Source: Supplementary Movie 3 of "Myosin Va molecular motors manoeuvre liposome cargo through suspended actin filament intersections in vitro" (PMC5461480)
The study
The authors use purified proteins, without cells, to study how small teams of the motor myosin Va carry fluid lipid vesicles (liposomes) where actin filaments cross. They compare filaments suspended in 3D with filaments lying flat on glass (2D).

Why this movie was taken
It is an example from the 2D assay. Chicken skeletal actin filaments are fixed to the glass in two batches, TRITC-phalloidin first (lower filament at a crossing), then FITC-phalloidin (upper). Red and green in the frames are presumably these two batches. Liposomes, about 350 nm wide with about 10 motors each in the standard assay, carry the dye DiO and presumably appear as blue spots; the caption's colours (yellow cargo, actin coloured by height) do not match the frames. FITC was bleached before liposome imaging, so the filaments are probably a still overlay. Epifluorescence, 1 mM ATP, 100 ms exposure; playback 4x real time, no printed clock. Scale bar 500 nm per the caption.

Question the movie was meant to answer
How does a motor-carried liposome move on the actin filaments, and what does it do at a crossing?

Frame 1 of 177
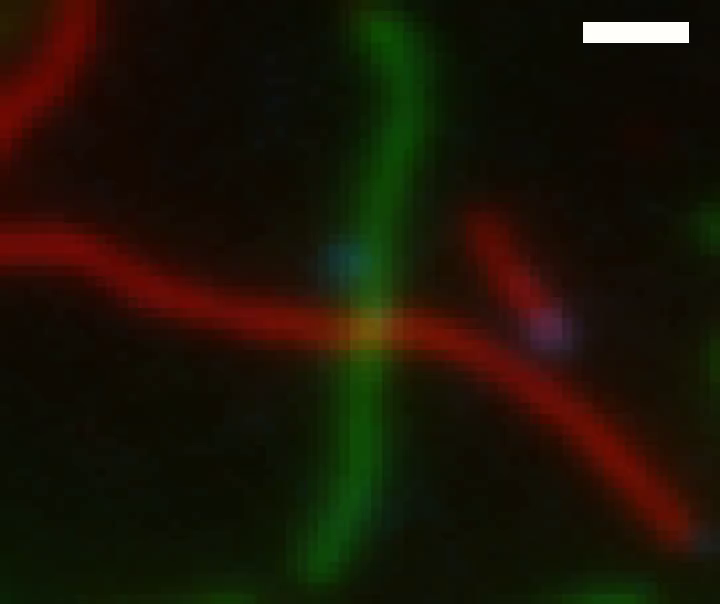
This is a minimal version of actin-based vesicle transport: phalloidin-stabilized filaments fixed to glass, with fluid-membraned liposomes carried by about ten myosin Va motors each. From other work, each two-headed motor hydrolyzes ATP to walk in roughly 36 nm steps toward a filament's barbed end. Because the lipids are fluid, motors can diffuse over the vesicle surface, and only a few probably engage actin at once. At a crossing, motors on one liposome may grip both filaments, so a tug-of-war could end in going straight, turning, stalling or detaching. Lying flat on glass, the lower filament leaves little room beneath it, and the upper one may act as a physical barrier.

Here a long TRITC filament, presumably the lower, passes under a FITC filament, their signals overlapping at a single intersection. One faint DiO spot, probably a liposome, sits beside the FITC filament about 300 nm from the crossing, close enough to be bound, though one frame cannot show that. A brighter one sits at the tip of a short TRITC filament, perhaps held at a barbed end where its motors ran out of track. Filament polarity is not marked, so the direction of travel must come from the motion itself.

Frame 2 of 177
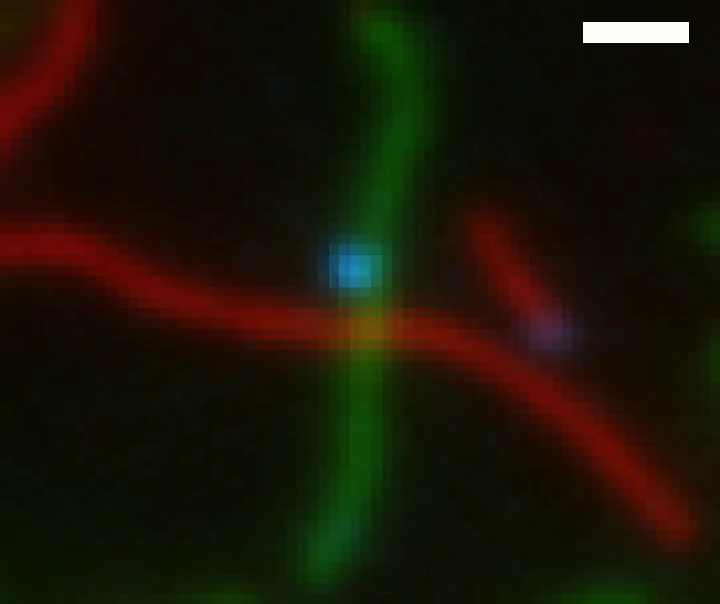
A liposome has probably just been captured on the FITC filament, just short of the crossing. Its DiO signal rises from faint to the brightest in the field, while the spot at the short filament's tip barely changes. A vesicle cannot gain that much dye between frames, so the earlier faintness more likely means it was still arriving, in view for only part of the exposure or out of focus; blending of movie frames could mimic this. Capture would need just one or a few myosin Va motors to bind actin.

The liposome's centre lies about 100 nm to one side of the filament, consistent with a 350 nm vesicle held against its flank. It moved roughly 35 nm, partly toward the crossing and partly toward the FITC filament. That is no more than one motor step, so settling or tethered wobble explains it as well as walking. The TRITC filament, nearly 300 nm away, is probably just beyond its motors' reach.

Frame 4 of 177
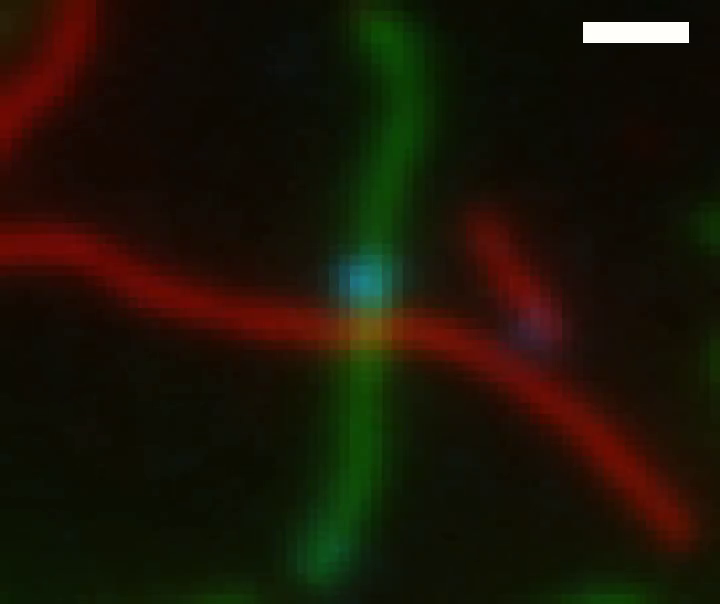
The liposome is now drawn up against the FITC filament, probably because more of its myosin Va motors have found actin, or because it has rolled on a single loose tether. Over two frames its DiO centre shifts from about 100 nm off the filament axis to nearly on it. Stepping along such a short stretch would not carry it that far sideways, so a change in how it is held is likelier.

It also creeps roughly 50 nm closer to the crossing. A second small advance in the same direction makes walking more plausible, though tethered wobble still fits. The TRITC filament, now about 220 nm from its centre, may be coming within the motors' reach, but nothing yet shows that they have bound it.

The liposome at the short TRITC filament shifts about 90 nm sideways yet stays at the tip, as expected if it pivots on its motors. DiO brightens briefly at the FITC filament's far end, perhaps a passing liposome.

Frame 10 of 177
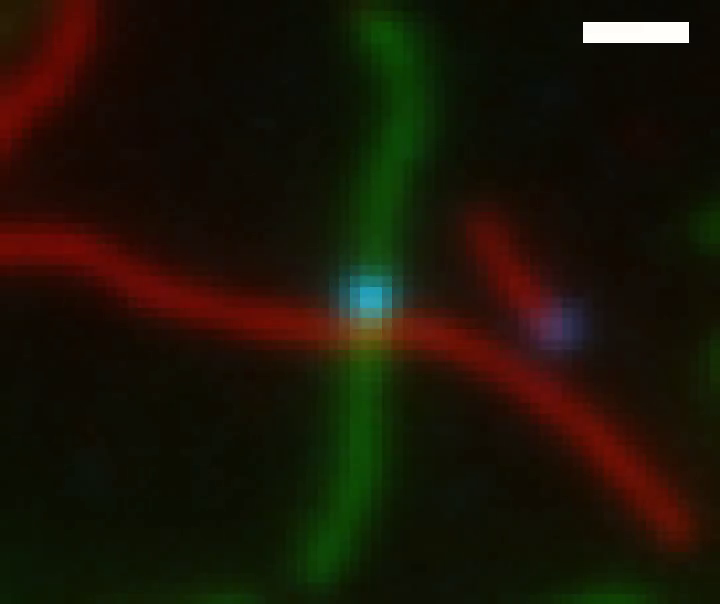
The liposome is probably walking: its myosin Va motors carry it along the FITC filament toward the crossing, so that filament's barbed end likely lies beyond the intersection. The DiO centre stays near the filament axis and creeps about 90 nm forward without a clear reversal, the equivalent of two or three motor steps. A vesicle wobbling on a tether should go back as often as forward, so this strengthens the case for directed motion.

Most of the advance comes early, and then the liposome slows about 130 nm short of the TRITC filament. That is less than its 175 nm radius, so its membrane probably already overhangs the lower filament and its motors can reach it. The slowing could mean that some have bound there and begun to resist, but a pause of this size could also be chance.

The liposome at the short filament's tip gives the contrast: it jitters back and forth by up to roughly 100 nm without making progress, as expected of a tethered vesicle. The DiO at the far end of the FITC filament has gone, which fits a passing liposome that did not stay bound.

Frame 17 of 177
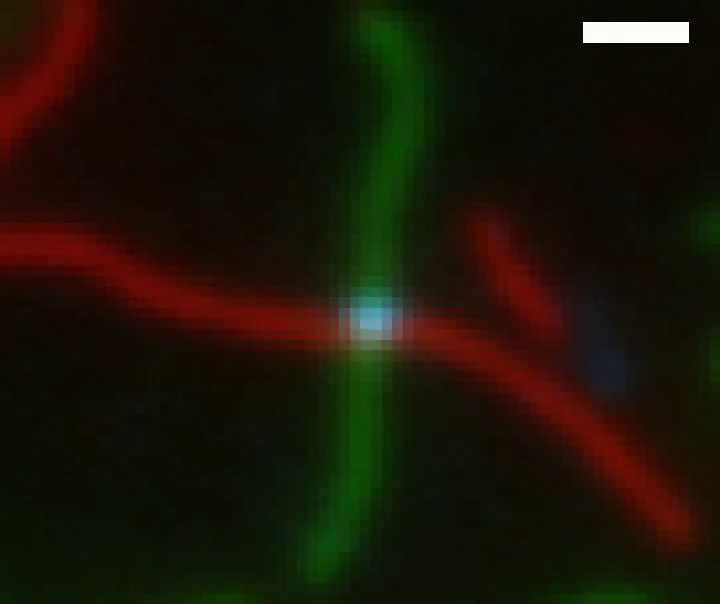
The liposome has reached the crossing, probably pulled by motors stepping along the FITC filament. It holds still at first, then its DiO centre advances about 90 nm over several frames, stopping within roughly 40 nm of the TRITC axis. The earlier slowing was therefore a brief pause, not a lasting stall, and renewed movement in the same direction strengthens the case for walking. With the vesicle now overlying both filaments, motors spread over its fluid membrane could grip either, so a tug-of-war is possible, though bound motors cannot be seen. It has not yet turned or passed through.

The other liposome has probably lost its hold on the short TRITC filament. Its DiO fades at the tip, then reappears faintly and smeared some 250-300 nm away, too far for the earlier pivoting. Motors at a track end have little actin left to rebind, which would favour release, but a long residual tether is still possible.

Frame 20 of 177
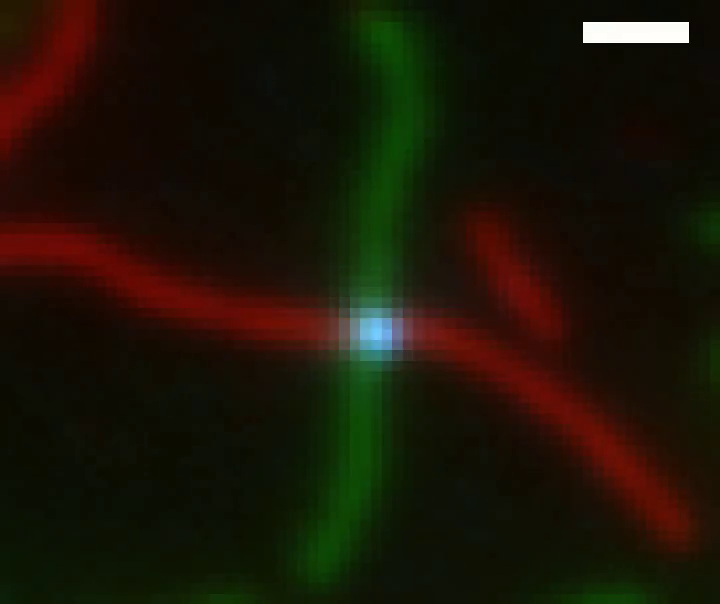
The liposome now sits squarely on the intersection, where its myosin Va motors can reach both filaments. Its DiO centre makes most of a 60-70 nm advance at once, about two motor steps along the FITC filament, then almost stops within roughly 30 nm of the TRITC axis. The sharp slowing would fit motors catching the lower filament and opposing those still on the upper one, though a chance pause is equally possible this early.

After the advance, the centre also shifts about 25 nm sideways, along the TRITC filament toward the short filament's side. That could be a first pull by motors on TRITC, but it is less than one 36 nm step and within the wobble of a tethered vesicle, so it does not yet show a turn.

The other liposome's faint DiO is gone after the first frame, which supports release over a long tether. A dim spot seen once, away from any filament, is probably a liposome drifting through solution.

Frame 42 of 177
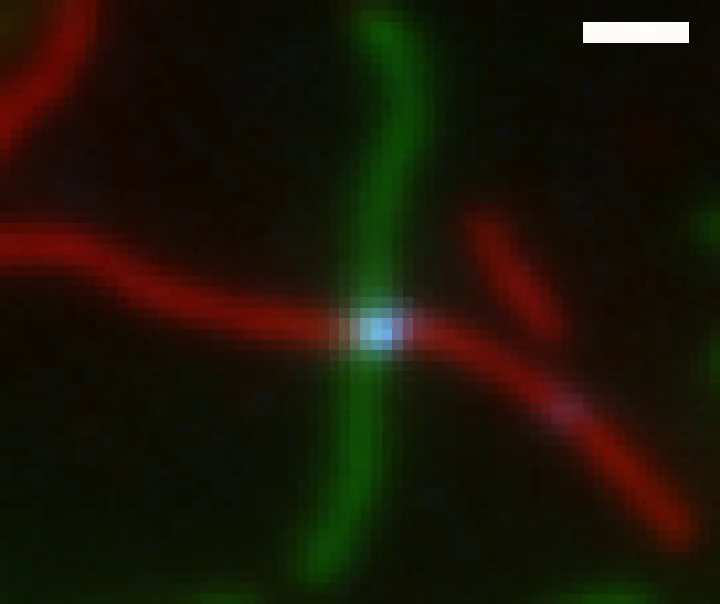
The liposome has stalled at the crossing, probably in a tug-of-war between myosin Va motors holding the two filaments. Its DiO centre first drifts another 20-25 nm forward along FITC, to just beyond the TRITC axis, and stays there for most of the interval. Near the end it slips back by about 40 nm, then shifts about 25 nm along TRITC toward the short filament's side. Each excursion is about one motor step, so neither direction is winning, but a backward slip followed by a shift along TRITC is what partial loss of the FITC-bound motors would look like. The DiO also dims by about a quarter during the slip and only partly recovers, so a change of focus or a dim vesicle leaving could have moved the centre instead.

If each frame is one 100 ms exposure, this is over 2 s, when unopposed myosin Va would usually travel several hundred nanometres. The hold now outlasts the earlier pauses, making chance less likely. A physical block also seems less likely, because this liposome came along the presumed upper filament, but motors stuck on actin could look the same.

About 950 nm away, a faint DiO spot appears on the TRITC filament and stays put, probably a small or dim liposome that binds without walking. It could be the one released earlier, but its path is not visible, and without travel it does not reveal TRITC polarity.

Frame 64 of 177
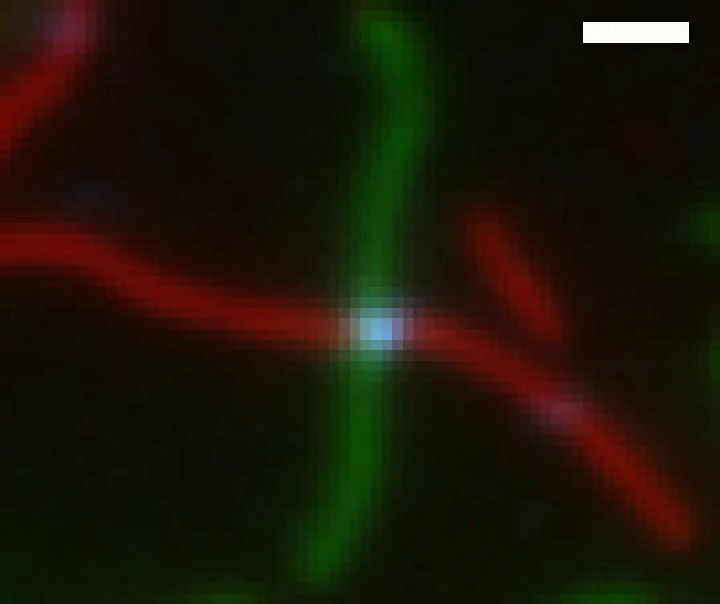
The tug-of-war at the crossing probably continues as a stalemate. The liposome's DiO centre shifts by no more than about 30 nm, less than one myosin Va step, and shows no lasting drift along either filament. If each frame is one 100 ms exposure, the hold has now lasted over 4 s. No single motor need hold on that long: in a fluid membrane with about ten motors, one that lets go can rebind or be replaced by another, keeping both filaments engaged. Motors stuck on actin would look the same.

The faint liposome on the TRITC filament also stays where it bound, even though it is far from any visible crossing. Immobility alone therefore does not prove opposing pulls.

Another liposome has probably been captured by a separate TRITC filament at the field's edge and carried along it. Diffuse DiO shows nearby first, then a spot appears on the filament and advances about 190 nm in one direction over 1 s, following the filament's curve. That is five or so motor steps and well beyond tethered wobble. It shows that vesicles here can walk a TRITC filament at the same time as this one is held at the crossing, so the hold is local and not a general loss of motor activity.

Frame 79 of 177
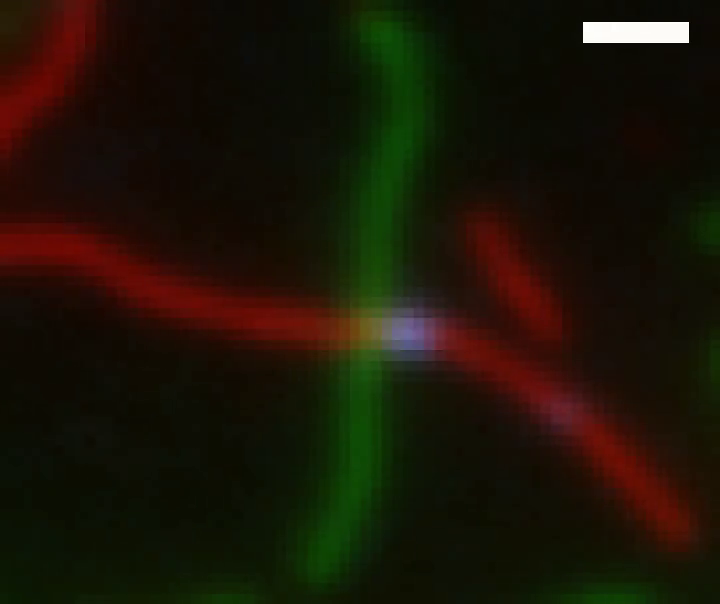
The tug-of-war appears to be resolving in favour of the TRITC filament: the liposome is starting a turn, probably pulled by myosin Va motors on that filament as those on FITC let go. It holds at the crossing for most of the interval, then its DiO centre moves about 50 nm along TRITC toward the short filament's side, and roughly 90 nm more in the last two frames. At 100 ms per frame, that final move is near 450 nm/s, close to unloaded myosin Va speed in other assays and far beyond the earlier wobble.

After over 5 s of stalemate, so abrupt a start suggests losing one or a few opposing motors tipped the balance, and it argues against motors permanently stuck on actin. TRITC's barbed end probably lies ahead. Now about 200 nm from the FITC axis, the liposome could still be tethered there, so the turn is not yet certain.

The faint liposome on TRITC stays put some 800 nm ahead. The liposome on the edge filament disappears, having detached or left view.

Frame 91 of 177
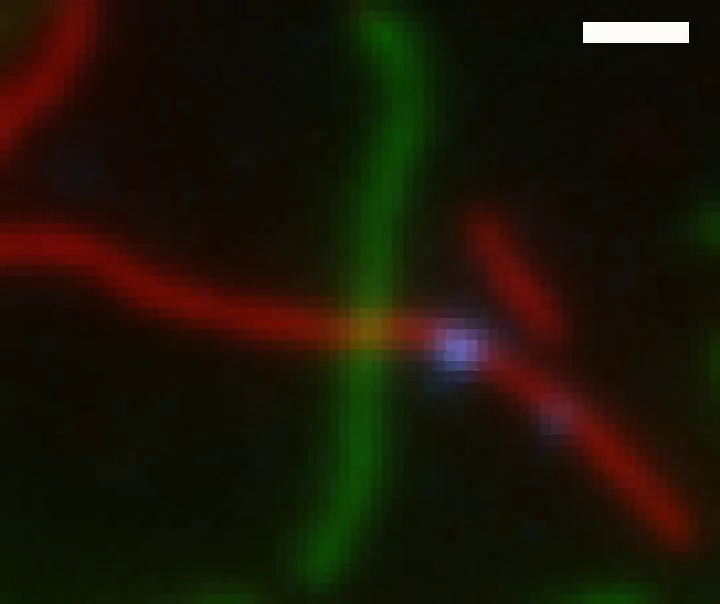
The liposome has now turned: it has left the crossing and is travelling along the TRITC filament, carried by myosin Va motors bound there. First it hesitates, with its DiO centre gaining only about 40 nm over six frames while some 200-240 nm from the FITC axis. That is roughly one vesicle radius plus a motor's reach, so a last FITC-bound motor probably held it back. The fast move before this may therefore have been only a partial release.

It then speeds up, covering about 200 nm in the next six frames (near 350 nm/s at 100 ms per frame) and bending with the TRITC filament. Its centre ends about 430 nm from the FITC axis, beyond plausible motor reach, so the tug-of-war is over. Sustained one-way movement supports TRITC's barbed end lying ahead.

The faint liposome, shifted within its wobble, still sits on the same track about 550 nm ahead, a possible obstacle.

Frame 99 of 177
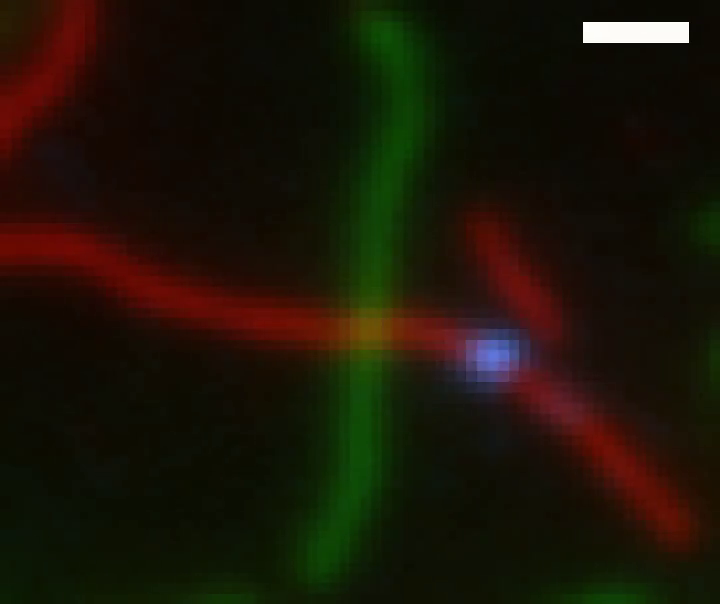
The liposome keeps walking along the TRITC filament but at a slower pace, so its myosin Va motors are probably now meeting some load or pausing between steps. It hardly moves at first, then its DiO centre advances in the same direction by about 20 nm per frame, roughly 160 nm in total. At 100 ms per frame that averages near 200 nm/s, against about 350 nm/s just before. With the centre now about 600 nm from the FITC axis, drag from the crossing is an unlikely cause, and continued one-way travel supports the turn being complete.

The filament's bend or chance variation in how many motors are engaged could explain the slowing. The end of the short TRITC filament is about 300 nm away, probably just beyond the motors' reach, but could soon compete for them.

The faint liposome stays on the track about 400 nm ahead, its DiO within its usual fluctuation, so the two vesicle membranes may be close to touching.

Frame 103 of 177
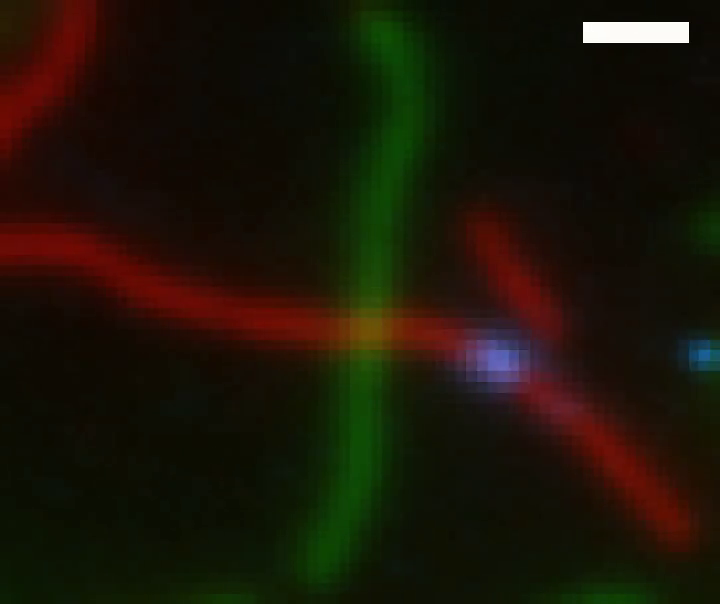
The liposome has slowed almost to a pause on the TRITC filament, so its myosin Va motors are probably stepping against some resistance or waiting between steps. Its DiO centre gains only about 40 nm in four frames, roughly one motor step. At 100 ms per frame that is about 100 nm/s, half the previous average, though so small a shift could be mostly wobble.

The faint liposome remains on the track roughly 375 nm ahead. For two 350 nm vesicles the membranes would be nearly in contact, so it could be acting as a roadblock, but a dim vesicle may be smaller and leave a gap. The short TRITC filament's end, still about 300 nm from the centre, is an alternative source of drag only if motors can reach that far. A chance pause also fits.

Another liposome appears in the last frame beside a FITC-labelled filament at the field's edge. One frame cannot tell capture from passing by.

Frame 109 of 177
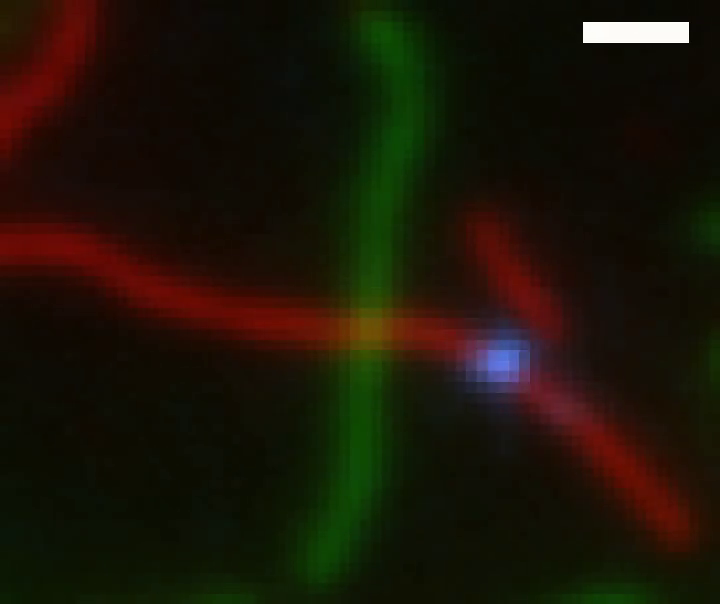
The liposome has stopped on the TRITC filament, so its myosin Va motors are holding on without net stepping. Its DiO centre moves by no more than about 30 nm, less than one motor step, and shows no steady drift. At 100 ms per frame this adds 0.6 s to the slowdown, long enough to cover about 200 nm at its earlier best pace. That makes a simple wait between steps less likely, though a chance pause is still possible.

The faint liposome still sits roughly 350 nm ahead and has not been pushed along, as a bound roadblock might behave; two full-size vesicles at this spacing would just touch. Motors reaching the short TRITC filament's end could also be pulling back, but no sideways shift toward it supports this. The DiO spot becomes somewhat brighter and more compact, perhaps because the vesicle is held more tightly or sits closer to focus.

The liposome beside the edge FITC filament is gone one frame later, so it was probably passing or only briefly bound.

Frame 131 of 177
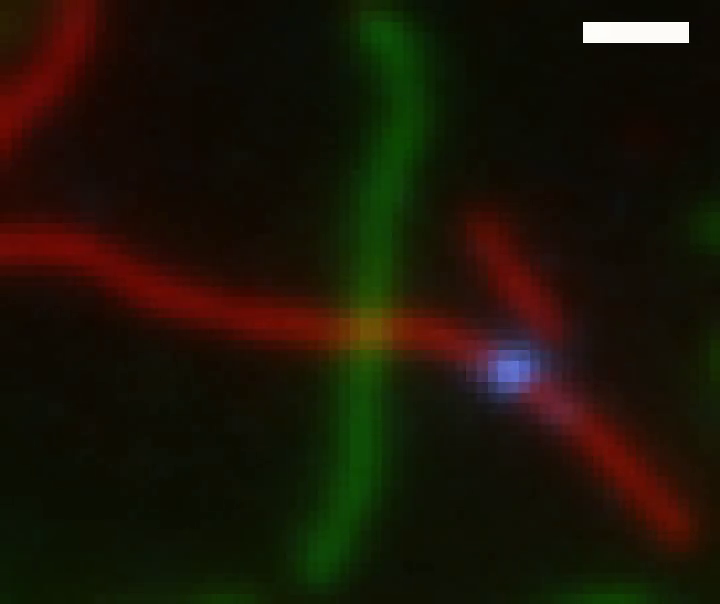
The liposome is still held up on the TRITC filament, its myosin Va motors bound but gaining very little ground. Its DiO centre barely moves for most of the interval, then shifts about 40 nm forward, roughly one motor step, and stays there. The net gain is about 60-70 nm in 22 frames; at 100 ms per frame that is near 30 nm/s, about a tenth of its earlier best pace. A hold now approaching 3 s makes a chance pause less likely and sustained resistance more so.

The faint liposome has not been pushed along, and the gap between centres narrows to roughly 300 nm. Two 350 nm vesicles side by side on one track would already touch, so contact with a bound roadblock is plausible, though the faint vesicle may be smaller. The short TRITC filament's end is now nearly as close, so motors tethered there remain an alternative. The forward direction of the small shift does not favour either explanation.

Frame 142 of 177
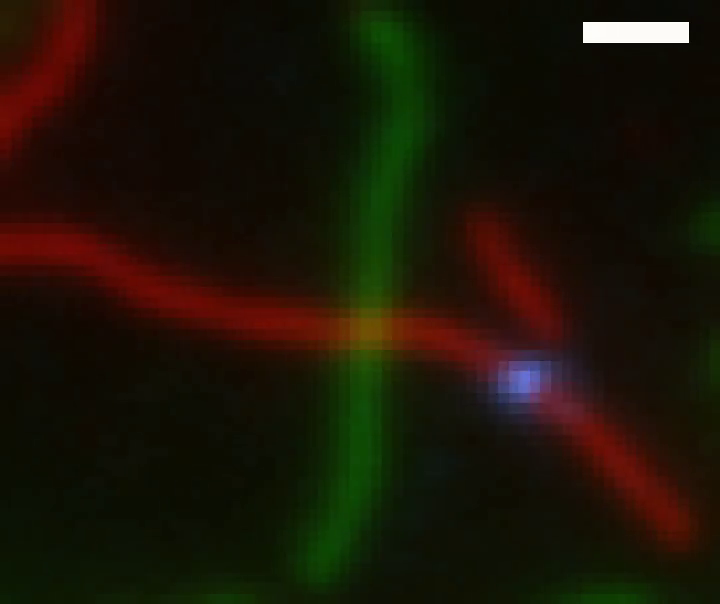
The liposome is creeping forward along the TRITC filament again, probably because its myosin Va motors are stepping against a load that slows them without fully stopping them. Its DiO centre stays near the filament axis and gains about 70 nm in the same direction, roughly two motor steps, in small advances with no clear reversal. At 100 ms per frame that is near 65 nm/s, about twice the previous average but well below the 350 nm/s reached earlier. Repeated one-way gains now favour slow walking over wobble.

The faint liposome stays where it bound, so the gap between centres narrows from about 290 to about 220 nm. It is therefore being approached, not pushed. Two 350 nm vesicles could not sit that close in line on one track, so the faint one is probably smaller, or the two lie on different sides of the filament. A simple head-on block between two full-size vesicles becomes less likely, while a soft or partial obstruction remains possible. The distance to the short TRITC filament's end is nearly unchanged, and the cargo is not drawn sideways toward it, so a tether there gains no support but is not excluded.

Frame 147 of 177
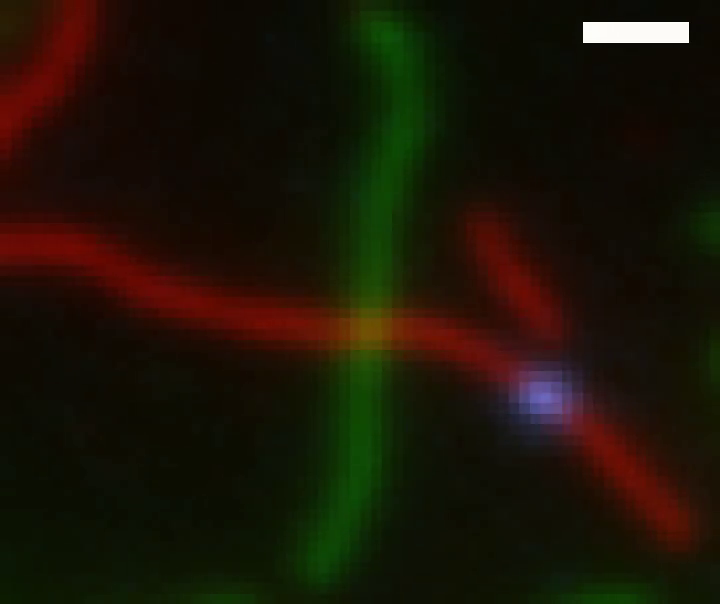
The liposome has sped up again along the TRITC filament, probably because whatever was loading its myosin Va motors has largely let go. Its DiO centre hardly moves at first, then advances in the same direction along the track, most steadily in the last two frames, for about 120 nm in total. At 100 ms per frame that averages near 250 nm/s, roughly four times the previous creep and approaching its earlier best.

The faint liposome does not visibly leave. Its DiO merges with the cargo's as the centres close to about 100 nm, but the signal on its far side does not fall, and the merged spot is stretched along the track, as expected of two vesicles too close to resolve. The cargo thus speeds up just when it should be pressing hardest on that vesicle. This weakens the simple roadblock idea, unless the faint vesicle is small enough, or placed so, that the cargo can slide over it. The short TRITC filament's end is now slightly farther behind, about 330 nm away, so a broken tether there could also explain the speed-up.

